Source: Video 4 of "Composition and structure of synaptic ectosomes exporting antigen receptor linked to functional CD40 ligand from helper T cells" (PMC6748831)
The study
The authors place human CD4+ T cells on glass-supported lipid bilayers that stand in for an antigen presenting cell, and study the material the T cells release at the contact. The bilayers carry the adhesion protein ICAM-1, with or without UCHT1-Fab (an anti-CD3 fragment that triggers the T cell receptor) and CD40 (the receptor for CD40 ligand).

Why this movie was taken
It is part of the description of T cell contacts as they change from stationary, symmetric synapses to migratory ones (kinapses). Live TIRF microscopy, which lights only about the first 200 nm above the bilayer. Four panels, left to right: UCHT1-Fab (grey); CD40 (grey); IRM, interference reflection, where close cell-bilayer contact looks dark; merge of UCHT1-Fab (magenta) and CD40 (green). Both labelled proteins belong to the bilayer, not the cell. The printed clock runs from 00:00 to 21:56, probably min:s. Scale bar 5 µm. Protein densities and time since cell addition are not stated for this movie.

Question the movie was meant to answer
How do the cell contacts and the UCHT1-Fab and CD40 signals change over time, and where are these signals relative to the contacts?

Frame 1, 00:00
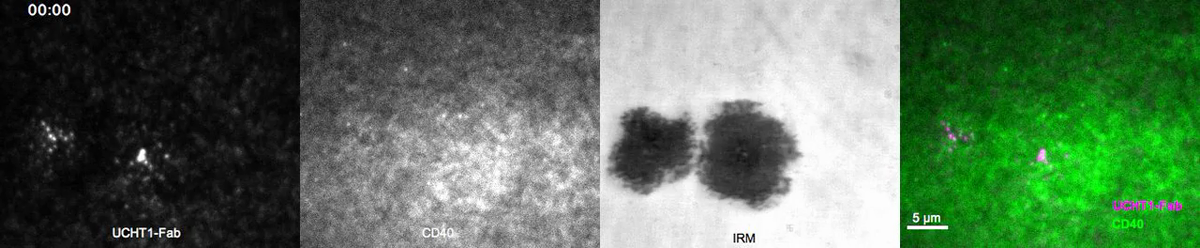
Two human CD4+ T cells have each spread a broad contact on a bilayer that imitates an antigen presenting cell. Normally, LFA-1 on the T cell grips ICAM-1, while the T cell receptor binds UCHT1-Fab and signals. Receptor microclusters form near the edge, and actin flow carries them inward, dragging the mobile Fab with them. In mature synapses, the centre is where the T cell sheds receptor-bearing vesicles and where CD40 ligand, the helper signal, can engage CD40; helper cells on such surfaces leave both behind on vesicles (PMC9203538). Because both labels sit on the bilayer, they report where T cell proteins have captured their partners, not the receptors themselves. The experiment asks what becomes of these captured molecules when a symmetric synapse breaks into a migrating kinapse.

At this point the contacts are roughly round, about 11 and 13 µm across, with ragged margins that suggest lamellipodial spreading. The larger cell has one compact central UCHT1-Fab spot, but most of its Fab is still dim puncta scattered over 7–9 µm, so inward transport has probably only begun. Its neighbour holds looser, off-centre puncta. CD40 shows no clear enrichment under either cell; its broad gradient probably reflects uneven illumination, so CD40 ligand engagement is not yet evident.

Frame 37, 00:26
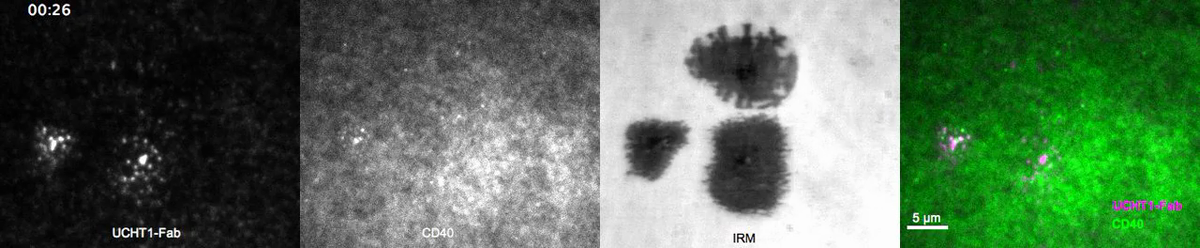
A third T cell lands and spreads within about 20 seconds. Isolated touches at 00:04 merge into a contact roughly 13 µm across, its edge advancing in finger-like and sheet-like protrusions, probably driven by actin polymerisation and held down by LFA-1 on ICAM-1. It shows at most a few faint UCHT1-Fab puncta, so adhesion is running ahead of visible receptor clustering. This landing shows how fast a broad contact can form before much Fab is captured, so the two older contacts need not be old either.

The two established cells instead pull in their margins. The smaller shrinks from about 11 to 8 µm, becomes wedge-shaped and separates from its neighbour, probably through actomyosin contraction and loss of edge adhesion. Both accumulate more Fab puncta, the smaller cell's signal roughly doubling. Under the smaller cell CD40 now gathers in puncta at one side of the Fab cluster, overlapping only part of it, the first sign here of CD40 ligand engagement. The larger cell lacks clear CD40 enrichment.

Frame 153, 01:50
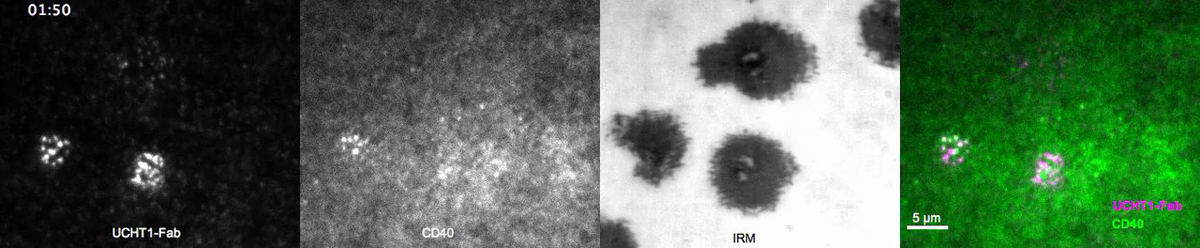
The larger established T cell completes its central consolidation: UCHT1-Fab puncta scattered over 6–8 µm draw together into a bright, granular cluster about 4 µm wide, while its contact rounds to roughly 10 µm. This fits receptor microclusters being carried inward by actin flow. Weak CD40 puncta now lie under this cluster, only a few per cent above the uneven bilayer signal, so CD40 ligand engagement follows Fab capture here.

The smaller cell keeps a compact patch of Fab and CD40. The two only partly overlap, so some captured molecules sit in separate, neighbouring puncta. Its contact shrinks, then spreads again asymmetrically, but the patch hardly moves, so this is edge remodelling rather than migration.

The third cell pulls in some margins and keeps a side lobe as scattered Fab puncta become numerous, over a minute after it spread. Bright islands open in its centre and in the larger cell's, suggesting that the membrane lifts locally, possibly over trapped or released material. Two more cells make contact at the field edges.

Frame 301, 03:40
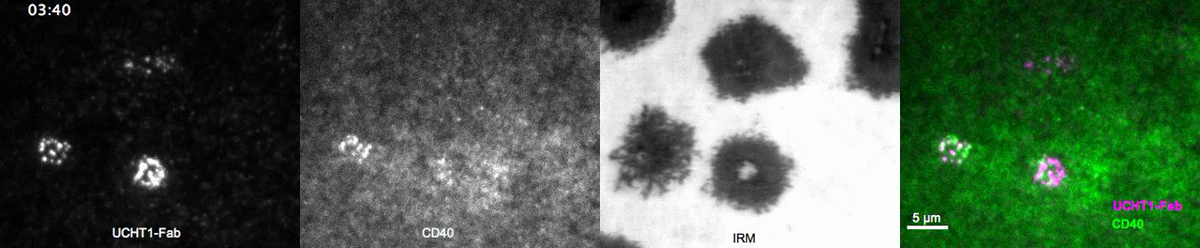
The larger T cell turns its centre into an organised zone. Its separate lifted islands merge into one round gap about 2 µm wide, and the surrounding UCHT1-Fab tightens into a nearly continuous, ring-like cluster. Its roughly round contact stays put, as in a stationary synapse. The gap probably holds the membrane off the bilayer, perhaps over secreted vesicles, though IRM shows only the separation. CD40 puncta now gather within the same central zone, still faint against the uneven bilayer signal but local to the cluster, so CD40 ligand engagement is building there.

In the third cell the central islands close by about 03:04, so lifting there was transient. Its few Fab puncta draw from a broad scatter into a short band while the contact loses its side lobe and becomes angular. Weak inward transport thus proceeds alongside a changing edge, without net migration.

The smaller cell repeatedly extends and withdraws fingers, briefly meeting the larger cell before spreading to about 10 µm. Its Fab and CD40 puncta hold position, still only partly overlapping, so captured molecules stay anchored despite the restless edge. The cell at one side spreads further, and another arrives at the opposite corner.

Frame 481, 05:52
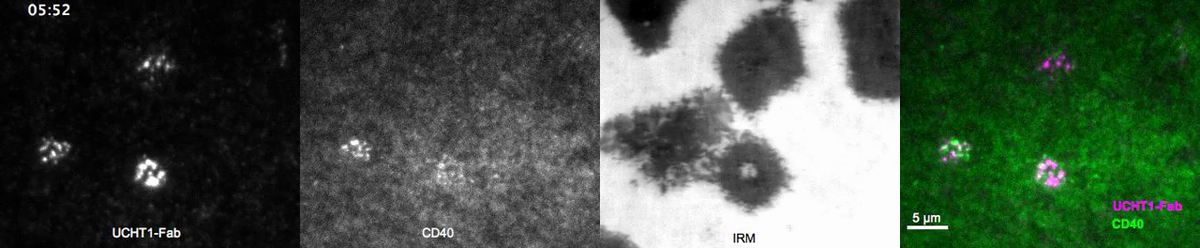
The smaller T cell breaks its symmetry by spreading rather than by moving away. It holds a roughly 10 µm contact with restless fingers until about 04:46, then expands, mostly after 05:08, into a ragged wedge about 16 µm long that reaches both neighbours. Its new front toward them is paler in IRM, so this lamella is probably only loosely attached. The Fab and CD40 puncta stay in place beneath it, many as neighbouring Fab-rich and CD40-rich spots, so the edge moves independently of the captured molecules and this is not yet a clear kinapse.

The larger T cell keeps its central gap, somewhat smaller, inside a bright Fab cluster. Its CD40 puncta strengthen further in the same zone while its Fab no longer increases, so CD40 ligand engagement continues after Fab capture has peaked.

In the third cell, Fab puncta draw in from about 6.5 to 4.5 µm near the centre as a pointed protrusion comes and goes, so slow inward transport continues with at most a trace of CD40. The cell at the upper corner loses contact area, while the one at the side gains faint Fab puncta.

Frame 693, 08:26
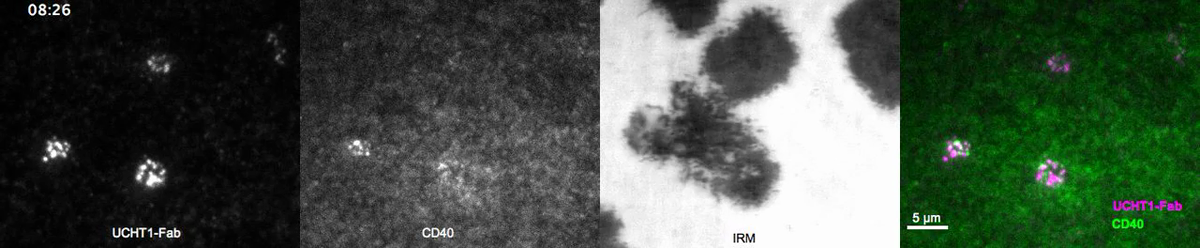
The smaller T cell becomes polarised, moving most of its contact toward its neighbours while leaving its captured molecules behind. Its outer margin draws in by about 4 µm by 07:59 as ragged fingers push toward both the larger and third cells. The Fab and CD40 patch tightens slightly but stays put, so a once-central patch now lies near the rear. This looks more kinapse-like than before, though a patchy, paler lobe re-extends around the patch by 08:26, so the cell has not left it.

The larger T cell's contact merges with this ragged front. Its central gap shrinks to about half after 07:07 and is crossed by streaks, yet its Fab ring and CD40 puncta persist. The neighbour's lamella may be sliding beneath it; alternatively, the gap itself is collapsing.

The third cell condenses its Fab into a small ring about 3 µm wide, and weak CD40 puncta now coincide with it, so CD40 capture is not confined to the first two cells. The cell at the side gains more distinct Fab puncta. The upper-corner cell spreads until about 06:58, then loses more than half its contact, showing its adhesion is reversible.

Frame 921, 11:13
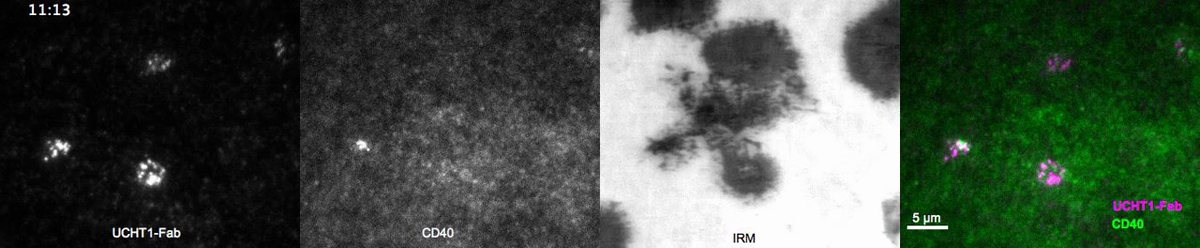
The smaller T cell now behaves much more like a kinapse: it pulls its contact off the captured molecules and shifts most of its adhesion into the space between its neighbours. The lobe around the patch retracts by 08:52, and from 10:16 a ragged, fingered lamella spreads beside the third cell. By 11:13 only a narrow tail reaches back to the Fab patch. That patch barely moves, so it probably anchors the rear or is being left on the bilayer; because the tail still touches it, release is not yet shown. Its CD40 condenses into one bright spot on the side facing the cell body, and the brightest Fab gathers in the same place while a few small CD40-free Fab puncta trail outward. Most of the two molecules thus come together rather than sorting apart.

The larger cell shrinks to about 6–7 µm but stays in place. Its central gap keeps shrinking even as the neighbour's lamella recedes, which favours collapse over simple overlap. Its CD40 ring persists with its Fab; bilayer CD40 dims everywhere by bleaching, which makes the ring look fainter than it is.

The third cell stays broad; its small Fab cluster dims, while CD40 on it strengthens.

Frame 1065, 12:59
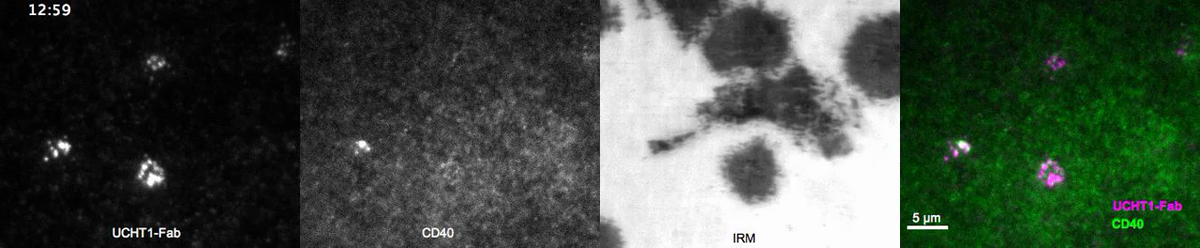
The smaller T cell now migrates as a clear kinapse, threading between its neighbours while staying tethered to its captured molecules. Its ragged front advances 5–6 µm in under two minutes, and from 12:24 a lobe curves around the larger cell. Meanwhile its rear narrows into a tail several micrometres long, probably drawn out by actin-driven advance at the front and contraction behind. The tail tip still sits on the stationary Fab patch and its CD40 spot, although by 12:59 its junction with the body is only a faint thread. Weak puncta lie along the tail, but no obvious new Fab or CD40 cluster forms under the front, so it advances without visible capture, probably on LFA-1–ICAM-1 adhesion.

The larger cell becomes fully separate and stays put. Its central gap is nearly closed by about 11:52 and stays so with no lamella covering it, so close contact returned by the gap's own collapse. Its Fab cluster and the CD40 puncta within it persist through this.

The third cell draws back the margin facing the kinapse by roughly 3 µm, so its small Fab and CD40 cluster, central before, now lies at that edge: it too is losing symmetry.

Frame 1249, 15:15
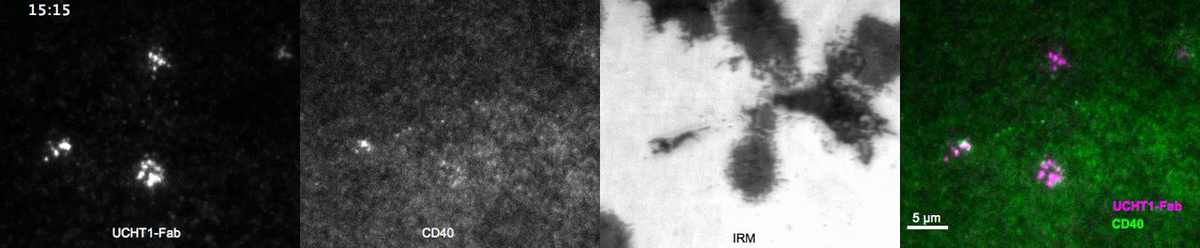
The kinapse's adhesive link to its captured molecules breaks, re-forms and breaks again. From about 13:03 to 13:38 a gap of up to 3 µm opens between tail and body, then the tail touches down along its length and thickens until about 14:44. It breaks again by 14:48, and by 15:15 several micrometres separate the body from a short remnant over the patch. The Fab and main CD40 spots have not moved, so anchorage there outlasted the tail. Because the first gap closed again, a thread lifted off the bilayer probably bridged it, and the second gap alone does not show scission. Helper T cells do leave vesicle tracks when they resume migration (PMC9203538). Beyond the gap, the body shifts about 6 µm and meets the cell at the side, becoming compact with a tapered rear, as expected if contraction pulled the rear in. No new Fab clusters appear beneath it.

The larger and third cells extend lobes toward the vacated space. The larger cell keeps its central Fab and CD40 puncta. The third cell's Fab brightens by over half but straddles the contact margin, its outermost punctum left just beyond it.

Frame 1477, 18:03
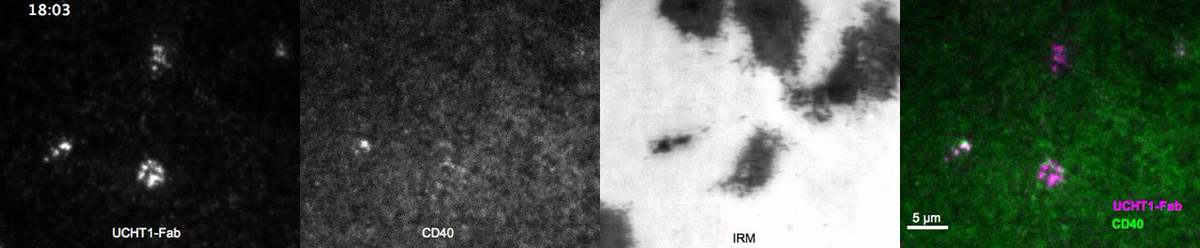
The kinapse shows that it can keep remodelling without its captured molecules. Its body retracts the tapered rear, swings round and fans out by 17:32, then by 18:03 lies along the side cell, more than 10 µm from the old patch, with no clear new Fab cluster. It has turned rather than travelled steadily, perhaps guided or obstructed by its neighbour.

The abandoned main Fab and CD40 spots stay fixed under the remnant. At about 16:39 the remnant briefly becomes a beaded strand about 12 µm long, then shortens again, consistent with a thin tether touching down and recoiling, so scission remains unproven. A separate CD40 punctum sits on this line about 5–6 µm beyond the patch, and a faint punctum carrying both Fab and CD40 starts to creep from the patch along the strand from about 16:00.

The third cell keeps its Fab at the margin. The cluster dims and stretches into a column as its main puncta shift about half a micrometre with the cell while the outermost stays put, so part of the captured Fab is being left behind. The larger cell withdraws its lobe and becomes angular, yet keeps its granular Fab cluster and CD40 puncta. Fab under the side cell clearly overlaps CD40.

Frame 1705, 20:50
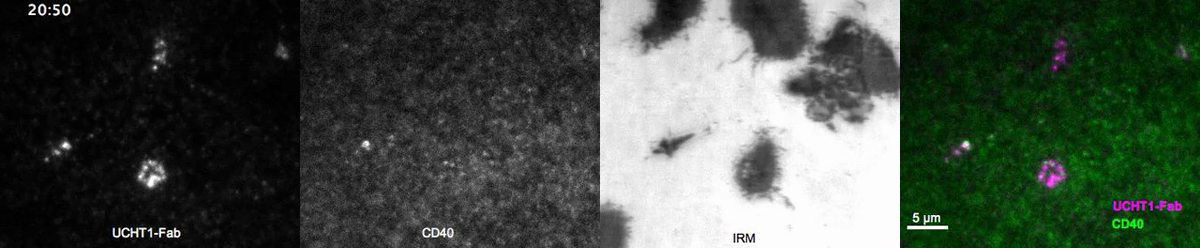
The kinapse stops making net progress and instead keeps rebuilding its contact against the side cell. It pushes a ragged lobe outward by 18:29, fans into a patchy sheet by 19:26, gathers into a denser body by 19:53, then frays again. The uneven IRM suggests attachment is being made and lost across the lamella, probably as actin protrusion and contraction alternate. Still no clear Fab cluster forms beneath it.

The abandoned Fab and CD40 stay fixed, CD40 as one bright spot with a weaker one beside it. The remnant shortens at 18:29, re-extends toward the cells and appears beaded at 19:26. The small punctum carrying both Fab and CD40 slides outward along it, faster after about 19:35 and by roughly 1 µm in the last minute or so. Such directed movement suggests that the strand is continuous membrane under tension and may still be linked to a cell.

The third cell draws its margin back a little further while its Fab remains a dim, narrow column; the outermost punctum stays beyond the edge, so a second cell is leaving some captured Fab behind. The larger cell rounds up, then shrinks, leaving a thin fibre; its Fab cluster persists, and its CD40 puncta are weaker but still present.

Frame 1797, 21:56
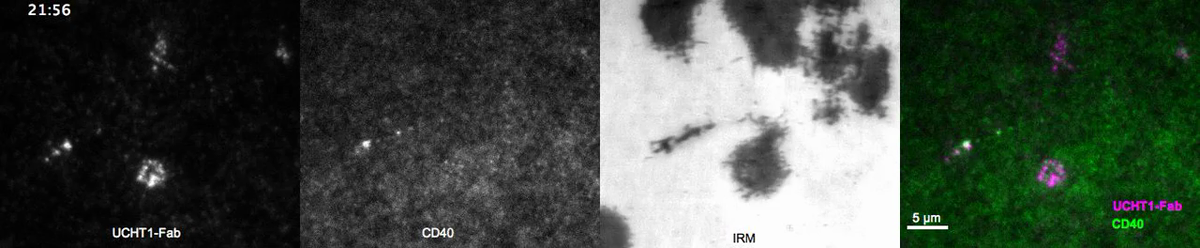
The kinapse is losing its continuous grip: its lobe briefly extends by 20:59, then breaks into islands and is mostly gone by 21:47, before a small separate patch touches down by 21:56. Its attachment is probably turning over faster than it can be consolidated, and it still gathers no clear Fab cluster. The side cell also draws in its outer margin, leaving its small Fab patch at an edge.

The abandoned Fab and main CD40 spot stay fixed while the remnant lengthens from about 6 to over 8 µm. Beaded contacts extend from it toward the larger cell. The small punctum carrying both Fab and CD40 slides nearly another micrometre outward along this strand, and a further CD40 punctum lies ahead of it near the strand's far end. The strand is therefore probably membrane carrying both CD40 ligand and receptor, being pulled or still extending, but its owner and any scission remain unresolved.

The larger cell retracts its fibre and re-spreads fingers around a persistent Fab cluster, so its earlier shrinkage was reversible. The third cell keeps a dim Fab column at its margin, with one punctum still outside. Thus most captured molecules outlast symmetry and, in one case, the main contact.

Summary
T cells grip the bilayer, probably through LFA-1 on ICAM-1, while inward actin flow is known to carry engaged receptors to the contact centre. Here, Fab and CD40 report where bilayer partners are captured. At 00:00 two cells already held Fab puncta. By 03:40 the larger cell had a ring-like Fab cluster with faint CD40 around a lifted central gap, and the smaller held Fab with partly overlapping CD40. A third cell, landing around 00:04–00:26, gathered less Fab, and weak CD40 on it by about 08:00.

The smaller cell then broke symmetry. It spread toward its neighbours (05:52–08:26), shifted most of its contact off the patch by 11:13, and trailed a tail. Its visible link broke at about 13:03–13:38, re-formed, and broke again by 14:48. The main Fab and CD40 stayed in place under a remnant, while the body gathered no clear new Fab cluster. The larger cell reshaped repeatedly but kept its central Fab and CD40, though its gap closed by about 11:52. From about 12:59 the third cell's margin drew back to its Fab, which then straddled the edge.

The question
The movie answers this partly. The contacts change from broad and fairly round to polarised and, in one clear case, migratory. Fab begins as scattered puncta, consolidates (by 01:50–03:40 in the larger cell), then mostly stays fixed as the contact moves. CD40 follows Fab: by 00:26 in the smaller cell, from about 01:50 in the larger, later and weakly in the third and side cells. In the smaller cell it first only partly overlaps Fab, then condenses by 11:13 into a spot on the brightest Fab. Both end up in the tail and then under a remnant separated from the main contact. The larger cell's signals remain central throughout; bleaching of bilayer CD40 makes its CD40 look weaker. The movie does not show whether the captured material is vesicular or whether the remnant is detached. Helper T cells are known to leave vesicle tracks when they resume migration (PMC9203538). One cell clearly leaves its main patch behind, and the third leaves a small part.

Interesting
1. CD40 and most Fab come together rather than apart: neighbouring Fab-rich and CD40-rich puncta (03:40–05:52) give way to one shared bright spot by 11:13, with a few CD40-free Fab puncta outside it. CD40 ligand and receptor may enter the same vesicles or membrane domain as the contact polarises. Confidence is good for one cell, though puncta below the optical resolution could still be separate; super-resolution imaging with labelled CD40 ligand and receptor would test it.

2. The remnant stays active: the first break closes again, the remnant beads and re-extends through 21:56, and a small punctum carrying both Fab and CD40 slides over 2 µm along it after about 16:00. It is probably still continuous with membrane lifted off the bilayer. The movements are clear, but the connection is inferred; a membrane dye with volumetric imaging, plus photobleaching across the gap, could distinguish tether from fragment.

3. The kinapse gathers no clear new Fab cluster after leaving its patch. It may have lost surface receptor, or its loose contact may fail to build clusters. The absence is fairly convincing, the cause speculative; tracking labelled receptor alongside a calcium reporter, and measuring the mobility of the remaining Fab, would help.

